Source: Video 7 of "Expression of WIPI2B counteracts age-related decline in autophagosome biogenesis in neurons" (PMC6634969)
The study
The authors culture dorsal root ganglion (DRG) neurons from mice of different ages for 2 days and film the tips of their neurites live, to compare how autophagosomes form there with age.

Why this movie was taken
It follows three autophagy proteins together in the distal neurite of one DRG neuron from an aged mouse (16–17 months). GFP-LC3B (transgene) labels autophagosome membranes once LC3B joins them; mCherry-ATG13 marks the initiation complex, which acts early; SNAP-ATG9, labelled with a SNAP dye, is a transmembrane protein thought to arrive with donor membrane. Four stacked panels show the same field: LC3B, Atg13 and Atg9 singly in grey, then the merge (LC3B green, Atg13 red, Atg9 blue). An arrowhead in the merge follows one punctum; its colour denotes which markers overlap there. Spinning-disk confocal, one frame every 3 s for 10 min; printed clock in min:s. Retrograde (towards the cell body) is to the right. Scale bar 2 µm.

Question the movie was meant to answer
Which of the three proteins are present at a forming autophagosome in an aged neuron, and how does each signal there behave over time?

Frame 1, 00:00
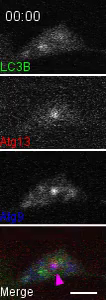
This swelling is the distal tip of a DRG neurite, a site where neurons build autophagosomes before carrying them back to the cell body. In established models, the ULK1 complex, which includes ATG13, starts the process; ATG9 vesicles help supply or seed membrane; and a cup-shaped phagophore expands. LC3B is then conjugated to lipid on that membrane, so diffuse GFP-LC3B condenses into a punctum, often growing into a ring, while the early factors usually leave. The movie asks whether an aged neuron keeps this order at one site: do ATG13 and ATG9 assemble, does LC3B follow, and do the early factors then let go?

At the start, the neuron already has an initiation site: ATG13 and ATG9 concentrate in the same compact spot near the middle of the swelling. LC3B shows no distinct enrichment there. It lies mostly diffuse through the cytoplasm, with a brighter patch just distal to the site that may be a separate autophagosome. The tracked site therefore looks early, before detectable LC3B recruitment, but it formed before filming began, so its age is unknown and it could equally be stalled. ATG9 also spreads through the rest of the tip, probably on vesicles too small to resolve, so overlap alone does not prove that membrane is being delivered.

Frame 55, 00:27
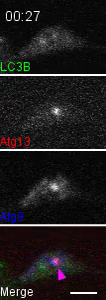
The neuron holds its initiation site together for these 27 s without detectable progress: ATG13 and ATG9 stay concentrated at one spot that barely moves within the tip, and LC3B still shows no clear enrichment there. ATG13 dims around 21 s and is bright again by 27 s, which is within frame-to-frame fluctuation and not release of the complex. Such persistence suggests the site is anchored, perhaps to ER as described in other cells, rather than being a chance encounter of mobile ATG9 vesicles.

ATG9 often sits slightly distal to ATG13. The two could occupy neighbouring membrane domains, but small movement between channel exposures would produce the same offset.

The separate LC3B patch just distal to the site becomes weaker after about 18 s, with no sign of LC3B passing to the tracked spot. It may have left the focal plane or dispersed, so its identity as an autophagosome remains uncertain. Half a minute is too short to call the tracked site stalled.

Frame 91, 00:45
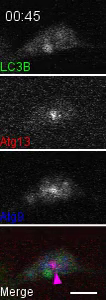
The neuron still holds ATG13 and ATG9 together at the tracked site, now for 45 s, with no lasting LC3B enrichment there. Their brightness fluctuates, but neither factor leaves, so the site still looks like an assembled initiation complex on ATG9-bearing membrane that has not begun detectable LC3B conjugation.

The neighbouring LC3B patch sharpens from about 33 s into a compact, roundish punctum along the edge of the swelling, so its earlier fading was probably focal drift rather than dispersal. This makes a separate autophagosome more likely. Neither ATG13 nor ATG9 is clearly concentrated on it, as expected if early factors had already left, though their departure was not filmed. The punctum ends closer to the tracked site but stays distinct; as the swelling also changes shape, this need not be directed transport. One small tip may therefore contain structures at different stages, and LC3B evidently can form puncta here while the tracked site lacks it.

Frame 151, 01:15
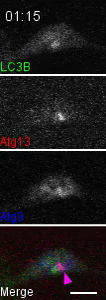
The neuron keeps ATG13 and ATG9 together at the tracked site for a full 75 s, still without clear LC3B enrichment there. ATG13 remains one compact spot, brightest near 01:00-01:03, with no sustained loss. ATG9 rearranges around it within seconds, briefly forming a band reaching distally at about 01:03 before a spot at the site stands out again. This suggests a persistent initiation complex among a mobile ATG9 vesicle pool, though the images cannot show whether vesicles fuse there.

The site and the neighbouring LC3B punctum both shift roughly half a micron retrogradely, and the gap between them narrows. Because the swelling also changes shape, cytoplasmic flow or tip movement could carry both; this is not evidence of motor-driven transport. Their sustained proximity could reflect a shared anchor, or the punctum could even be part of the same structure, but LC3B stays offset from ATG13. The LC3B punctum looks weaker by 01:09-01:15, giving no sign of a growing phagophore.

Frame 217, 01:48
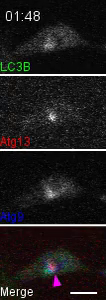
The neuron keeps its initiation site through a brief apparent loss. ATG13 stays compact to 01:30, nearly fades at 01:36, then recovers partly by 01:42 and strongly by 01:48. The LC3B punctum remains visible at 01:36, so focus was not lost across the whole tip. The site probably tilted or moved slightly out of plane, though rapid ATG13 exchange is possible; either way, this is not lasting release. ATG9 is diffuse and shifting around it, then concentrates with ATG13 again at 01:48.

The site also moves about 0.6 µm distally, mostly after 01:30, undoing its earlier retrograde shift. Such back-and-forth motion fits a site carried within a moving tip, not one leaving for the cell body.

ATG13 finishes closer to the LC3B punctum, which looks broader and partly overlaps it. At this separation, near the resolution limit, that could be two neighbouring structures or LC3B beginning to join the site's membrane. Because their peaks remain offset, LC3B recruitment is not yet established.

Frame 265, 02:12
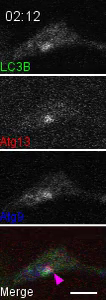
The neuron strengthens the pairing of ATG13 and ATG9 without yet committing the site to clear LC3B recruitment. From 01:51 to 02:06 ATG13 is a bright, compact spot and ATG9 concentrates on it in nearly every frame, more tightly than before. The initiation complex therefore survived the near-loss at 01:36, and ATG9-bearing membrane is probably held there rather than merely passing.

LC3B remains a separate peak along the distal edge. Its gap from ATG13 opens to about half a micron around 02:03, then closes to roughly 0.3 µm by 02:12. The broad overlap at 01:48 was thus not the start of steady recruitment, although a shared structure with separate domains remains possible. The authors' arrowhead also still marks only ATG13 and ATG9.

By 02:12 the swelling extends distally and carries the site with it. ATG13 dims and ATG9 spreads along the distal edge, but one such frame could reflect reshaping or focus rather than release.

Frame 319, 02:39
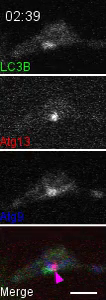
The neuron keeps its initiation complex assembled, so the dimming and ATG9 spreading at 02:12 were not release. ATG13 stays a compact spot throughout and is bright again by 02:39. ATG9 is more diffuse around it until 02:24, then concentrates on it from 02:27, which fits ATG9-bearing membrane being repeatedly gathered or retained there.

LC3B remains brightest just distal to the site, usually about half a micron from ATG13, but its peak comes within about 0.2 µm at 02:24 and 02:33. At 02:33 the punctum is lengthened along the swelling's edge toward the site, and by 02:39 the peaks are about 0.4 µm apart again. This could be an elongating neighbour or a domain of a shared structure; it is not yet lasting LC3B recruitment to the ATG13 spot.

The distal side of the swelling narrows as both puncta shift roughly 0.3–0.4 µm retrogradely, again probably carried with the tip. In the neurite shaft, a separate ATG9 punctum without clear ATG13 or LC3B moves about 0.7 µm toward the swelling by 02:30, then hovers there. It may be an incoming ATG9 carrier, but it has not reached the site.

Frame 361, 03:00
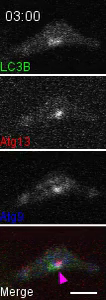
The neuron brings LC3B-bearing membrane into closer contact with its initiation site, but does not clearly recruit LC3B onto it. ATG13 stretches slightly and weakens around 02:51, then is compact again by 03:00, so the complex is still retained. ATG9 gathers tightly on it until 02:48, spreads at 02:51 and returns by 02:57, continuing the earlier gather-and-spread pattern.

LC3B overlaps the site's edge at 02:42–02:45. At 02:57 it forms two lobes, one reaching into the ATG13–ATG9 spot, but by 03:00 it is weaker and its main signal again lies distal. Contact this persistent, with both structures shifting about 0.4 µm retrogradely together, favours tethering or domains of one structure over a chance neighbour, though shared tip movement could also explain it.

ATG9 also collects in the distal process from 02:51. By 03:00 faint ATG13 is there too, possibly just thicker cytoplasm. The ATG9 punctum in the shaft sets off again after 02:48, covering about 0.6 µm toward the swelling by 03:00. It is still outside, so it has not supplied the site.

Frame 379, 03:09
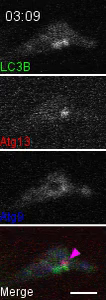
The neuron now shows a second lobe of LC3B pressed against its initiation site, which raises the possibility that the two belong to one structure. LC3B only trails toward ATG13 at 03:03. By 03:06 it forms two distinct lobes along the swelling's edge, and at 03:09 both remain, the newer one beside ATG13 and slightly overlapping it. Growth along a membrane, a second punctum or rotation of one curved structure could each explain this. The newer LC3B peak lies about 0.2 µm from ATG13 at 03:06 and 0.3 µm at 03:09, so recruitment onto the spot itself is not shown, and two frames cannot show that the lobe will last.

ATG13 stays compact while ATG9 loosens, still present at the site but at roughly half its strength at 03:00. ATG13 and the LC3B lobes move about 0.4 µm retrogradely together, again possibly carried with the tip.

The distal ATG13 and ATG9 accumulation fades by 03:09, so it was not a lasting second site. The shaft ATG9 punctum brightens and moves about 0.6 µm nearer, but remains outside the swelling.

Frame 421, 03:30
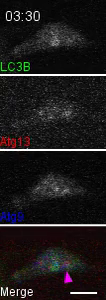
The neuron brings LC3B into close overlap with the initiation site again, but does not keep it there. ATG13 stays compact to 03:21, with only a modest ATG9 peak on or beside it. An LC3B extension reaches into that spot, most clearly at 03:18, when its peak lies within about 0.1 µm of ATG13 while the main LC3B mass remains distal. By 03:21 LC3B has drawn back into one punctum. A curved membrane turning in and out of view, or a tethered neighbour, fits better than steady LC3B conjugation at the site.

ATG13 fades from 03:24 and by 03:27 has nearly dissolved into the cytoplasmic background. ATG9 fades with it, but the LC3B punctum, now about 1 µm distal, stays distinct through 03:27 and weakens only at 03:30, so focus was not lost across the whole tip. Joint fading of both early factors fits the site itself tilting or moving out of plane, though release of both is possible; only a lasting absence would show disassembly.

The shaft ATG9 punctum does reach the swelling: it meets the retrograde edge at about 03:18, some 0.8 µm from the site, and merges with the ATG9 there. This looks like a carrier joining the tip's ATG9 pool, but ATG9 at the site has not risen, so delivery is not shown.

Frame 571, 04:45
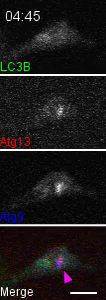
The neuron rebuilds its paired ATG13–ATG9 signal, so the fading at 03:27–03:30 was not disassembly. ATG13 is briefly compact at 03:39, dips at 03:42 and is steadier from 03:48. ATG9 lags slightly, then stays concentrated with ATG13 to 04:45, when both form a short, elongated cluster. ATG9 at the site roughly doubles while the tip's total ATG9 hardly changes, so ATG9-bearing membrane is probably being gathered from the pool already in the tip, which the shaft carrier had just joined; no individual delivery can be traced. The site also shifts about half a micron distally.

LC3B does not follow this build-up, but it touches the site twice. Its distal punctum is bright at 03:42; at 03:57–04:03 a second LC3B punctum appears on the site's inner, retrograde flank, about 0.3 µm from ATG13. Both fade, and LC3B is not distinct at 04:18. At 04:33–04:39 an LC3B punctum again overlaps the inner flank, but by 04:45 LC3B is only a broad patch more than 1 µm distal. Whether these are one object is unclear. This separation weakens the earlier case for a shared structure; mobile neighbours look more likely. After nearly five minutes, early factors persist without lasting LC3B recruitment, increasingly consistent with stalling.

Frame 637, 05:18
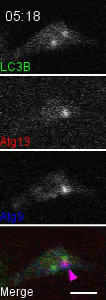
The neuron keeps its initiation complex assembled while LC3B gathers again on the site's inner flank. ATG13 stays compact throughout. ATG9 stays concentrated with it, apart from a dip near 05:06 that recovers by 05:12, so neither early factor is being lastingly released.

LC3B is almost entirely diffuse at 04:54. A punctum stands out beside ATG13 at 04:57, about 0.3 µm away, weakens at 05:00 and 05:06, and is distinct again at 05:09. By 05:18 it still touches the edge of the ATG13 spot with its peak 0.3–0.4 µm away, while a second punctum lies roughly 0.9 µm distal. Having two puncta at once shows that LC3B occupies at least two places here. The flanking punctum's appearance within one 3 s frame, at the same flank as at 04:33, fits a neighbour returning to focus better than gradual LC3B conjugation, though an adjoining membrane domain remains possible.

The site shifts about 0.4 µm retrogradely in two small steps, well within its earlier back-and-forth range. Stalling remains plausible, but this flank is now where LC3B recruitment would need to persist.

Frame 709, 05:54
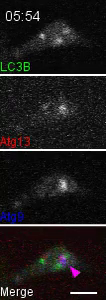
The neuron now keeps an LC3B punctum beside its initiation site for the whole interval, its most persistent contact so far. The LC3B peak shifts around ATG13 from the inner to the retrograde flank by 05:30 and stays roughly 0.2–0.4 µm away, weakening by 05:54. This revives the possibility of a tethered neighbour or an adjoining membrane domain, but LC3B still does not clearly join the ATG13–ATG9 spot.

The early factors are not released. ATG9 is compact and bright at 05:42, then elongates by 05:54 as ATG13 broadens, suggesting that ATG9-bearing membrane is rearranging or the site is turning.

A second initiation site probably forms about 1 µm distal. By 05:39 a separate ATG13 spot, about half as strong as the tracked one, stands clear of the cytoplasm with no LC3B punctum on it. An LC3B punctum appears beside it at 05:48 and coincides with it at 05:51. By 05:54 LC3B is sharper and about half a micron further distal, with ATG13 slightly offset. ATG13 first and LC3B within about 10–15 s is the order expected of a forming autophagosome, although ATG9 never concentrates there.

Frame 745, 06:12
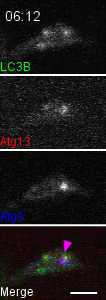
The neuron keeps LC3B against its initiation site for another 18 s, now in closer contact. The retrograde-flank LC3B punctum, weak at 05:54, brightens by 06:00. From 06:03 it overlaps the ATG13 edge, with peaks only about 0.2–0.3 µm apart, while ATG9 stays compact and tends to lie on the side away from LC3B. ATG13 could therefore mark a junction between ATG9-bearing membrane and a small LC3B-positive membrane, although channel delay could contribute to the offset. Neither early factor is released; ATG13's dimming at 06:12 is within its usual fluctuation. The authors' arrowhead still marks only ATG13 and ATG9.

The distal LC3B punctum shares its position with ATG13 at 06:00, 06:06 and 06:12, well above the ATG13 seen at most other LC3B puncta. A second site in which ATG13 has acquired LC3B is therefore likely, still without concentrated ATG9.

LC3B on the opposite side of the swelling jumps by more than a micron between 3 s frames and ends distal. It could be one mobile neighbour or two puncta moving in and out of focus; either way it is unlike the flanking one.

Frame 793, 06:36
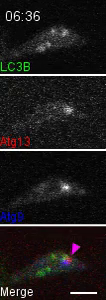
The neuron holds LC3B close against ATG13 and ATG9, completing its longest tight contact yet, but does not build on it. From 06:15 to 06:24 the flanking LC3B peak lies within about 0.2 µm of ATG13, with ATG9 just inward. LC3B there does not brighten or enlarge, so this is not the build-up expected of an expanding phagophore.

By 06:36 ATG13 has moved to the retrograde side of both LC3B and ATG9, each roughly 0.3–0.4 µm away. That reversal suggests neighbouring membrane domains turning or sliding past one another, though motion between channel exposures could contribute. Both early factors remain concentrated.

The distal punctum behaves differently. LC3B is brightest there at 06:18, with ATG13 on the same spot; from 06:21 ATG13 sinks toward the cytoplasmic level while LC3B persists. An early factor leaving as LC3B stays is what productive formation predicts, and what the tracked site has not done, but the ATG13 here is faint and ATG9 was never seen, so this handover is probable and not proven. Mostly after 06:30 the punctum moves about 0.6 µm toward the tracked site. The LC3B on the opposite side broadens, then resolves into two puncta, which could be separate neighbours rather than one dividing structure.

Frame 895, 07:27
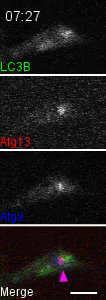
The neuron gathers LC3B into one stronger punctum against its initiation site while still holding both early factors. The distal LC3B punctum keeps approaching, with faint ATG13 on it once more at 06:48, and touches the flanking one at 06:51. By 06:54 only a single, brighter punctum is distinct; they may have joined, overlapped, or one may have left focus. It stays bright to 07:24, the clearest LC3B build-up next to the site so far, but it never becomes a ring and it dims by 07:27.

ATG13 and ATG9 realign tightly from 06:39, so the offset at 06:36 was not lasting separation. The LC3B peak stays mostly about 0.3–0.5 µm away, closing briefly to 0.2 µm at 07:12, and moves from the site's distal flank around the edge to the retrograde flank as the site shifts about half a micron distally. A neighbour loosely tethered to the site, or a turning structure with separate domains, fits this better than LC3B conjugation on the ATG13–ATG9 spot itself. The tracked site still shows no handover from early factors to LC3B, so stalling there remains plausible.

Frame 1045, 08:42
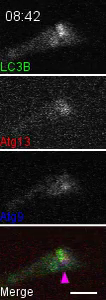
The neuron builds up LC3B around its initiation site, while the early-factor cluster becomes less compact. From 07:30 to 07:51 weak LC3B repeatedly overlaps the ATG13 edge, and a distinct punctum stays on the retrograde flank until about 08:18. At 07:54 a brighter punctum also appears on the inner flank, about 0.4 µm from ATG13. From 08:03 a bright punctum lies on the swelling's edge, roughly 0.8–1 µm from ATG13 by 08:15. The flanking and edge puncta are therefore separate structures, and only the first keeps close to the site.

At 08:27–08:33 LC3B briefly forms a ring-like arc, about 1 µm across, beside the site. By 08:42 it is a bright, elongated mass whose end overlaps the ATG13 edge. An LC3B-bearing membrane turning in view, or neighbouring puncta converging, could produce both shapes, so the arc does not establish phagophore expansion.

ATG13 and ATG9 stay paired and compact through 08:15, then both broaden and weaken, most clearly at 08:30–08:42. LC3B is bright then, so focus was not lost across the whole tip. This could be the start of early-factor release, but similar dips have recovered, and the authors' arrowhead still marks only ATG13 and ATG9.

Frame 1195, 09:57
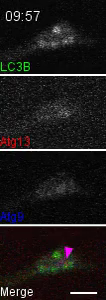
The neuron reassembles its initiation complex once more, so the broadening at 08:30–08:42 was not lasting release. At 08:51–08:54, as ATG13 turns compact again, an LC3B punctum lies within about 0.1 µm of it, the closest match held for two consecutive frames. ATG9 is weak then and gathers tightly only from 09:00 to 09:15. LC3B still overlaps the ATG13 edge at 09:06, but from 09:09 to 09:33 it sits mostly about 0.4 µm retrograde, with other puncta at the swelling's edge. The contact therefore did not become recruitment, and the elongated mass at 08:42 was more likely neighbouring puncta than one expanding phagophore.

ATG13 dims at 09:21–09:27, recovers partly by 09:33 and meets an LC3B punctum again in the single frame at 09:48. From 09:51 several LC3B puncta lie around the swelling, while ATG13 is faint and broad and ATG9 nearly diffuse. The sharp LC3B argues against whole-tip defocus, but similar dips have recovered, so release cannot be called this close to the end of filming; the ATG9 label has also weakened across the whole tip, so bleaching may add to its loss. Over nearly ten minutes, early factors persisted without a lasting LC3B handover, which supports a stalled site in this aged neuron; without young controls, this movie alone cannot attribute it to age.

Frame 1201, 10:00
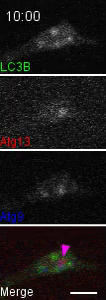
The neuron ends the movie with a weak, partial return of its initiation complex, so the fading at 09:57 was not complete release. Within one 3 s frame ATG13 condenses into a faint spot, at about half its usual contrast, and ATG9 regains a peak beside it, about 0.3 µm away. Recovery this fast fits the site moving back into view or a brief rearrangement better than disassembly and rebuilding, but one frame cannot show whether it would have recovered fully.

LC3B still does not join the site. Its two clearest puncta lie about 0.5 µm retrograde of ATG13 and 0.8 µm away on the inner edge, and the others have weakened. ATG9 also gathers about 1.3 µm distal to the site without matching ATG13, but in one frame this may be a passing vesicle cluster.

Over ten minutes this site kept ATG13 and ATG9, with only transient LC3B overlap and no ring lasting more than a few frames nearby. That supports stalling between initiation and LC3B-marked phagophore growth. Its age before filming and its later fate remain unknown, and an effect of ageing needs young neurons for comparison.

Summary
In the distal neurite, autophagy normally begins when the ATG13-containing ULK1 complex assembles with ATG9-bearing membrane. The phagophore then acquires lipidated LC3B as it grows, and early factors usually leave. This neuron already has ATG13 and ATG9 together at 00:00 and still has both, weakly, at 10:00. The pair is strong at 01:51–02:06, rebuilds at 03:54–04:45 and holds steadily to about 07:20. It fades several times (01:36, 03:27–03:30, 08:30–08:42, 09:51–09:57) and recovers each time, only partly at the end. The site shifts back and forth within the tip, with a net retrograde shift of about half a micron, and does not leave for the cell body.

LC3B puncta become more numerous in the tip, from about one to two or three at a time. They repeatedly touch the site, overlapping it at 03:18, 06:03–06:24 and most closely at 08:51–08:54, but never settle there or form a sustained ring. By contrast, a second, fainter ATG13 spot about 1 µm distal (from 05:39) gains an LC3B punctum at 05:48–05:51 and mostly loses ATG13 after 06:18 while LC3B stays. The same tip can therefore probably hand over from ATG13 to LC3B, while the tracked site appears held before that step.

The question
The movie answers this partly. ATG13 and ATG9 are both present at the tracked site from 00:00 to 10:00, fading together at times, as at 03:30. LC3B is absent at 00:00, close by at 02:12, offset at 06:36 and in separate puncta at 10:00. Its overlaps last seconds, so stable recruitment is not seen, and the authors' arrowhead marks only ATG13 and ATG9 throughout. In productive events in the study's other movies (Videos 1 and 5), ATG13 gains LC3B and leaves within about two minutes, so ten minutes without handover supports stalling. The site's start and fate were not filmed, weak lipidation could escape detection, and the ATG9 label weakens across the tip, so its late decline may be partly bleaching. One aged neuron cannot show an effect of age; the young neuron in Video 5 also contains a site marked as stalled.

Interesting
First, ATG13 and ATG9 dip together within seconds while LC3B elsewhere in the tip does not. That favours the whole site tilting or leaving the focal plane over independent exchange of one protein; joint release and return is the alternative. ATG13 does return in waves during mitophagy in other cells (PMC8143212). I am confident of the shared dips, less so of the cause. Fast volumetric imaging and FRAP of each protein would separate these.

Second, LC3B contacts the tracked site without joining it, whereas the distal spot takes LC3B without visible ATG9. The block could lie at LC3 conjugation, for which WIPI2B recruits the ATG12–ATG5–ATG16L1 complex (PMC4104028); none of these was labelled here. LC3B lies close to the site about twice as often as expected if the two moved independently, but tethering is still a guess. Imaging WIPI2B and ATG16L1 at both kinds of site, lipidation-deficient LC3B (G120A) and correlative electron microscopy would test this.

Third, an ATG9 punctum in the shaft moved about 2 µm from 02:48 and merged with the swelling's edge at about 03:18, and ATG9 gathered at the site from 03:48. Its arrival is clear; supply of the site is a guess, since the tip's total ATG9 did not rise. Photoactivating ATG9 in the shaft would test this. ATG9 also often sits beside ATG13, as at 06:36, which could reflect separate membrane domains or channel delay.

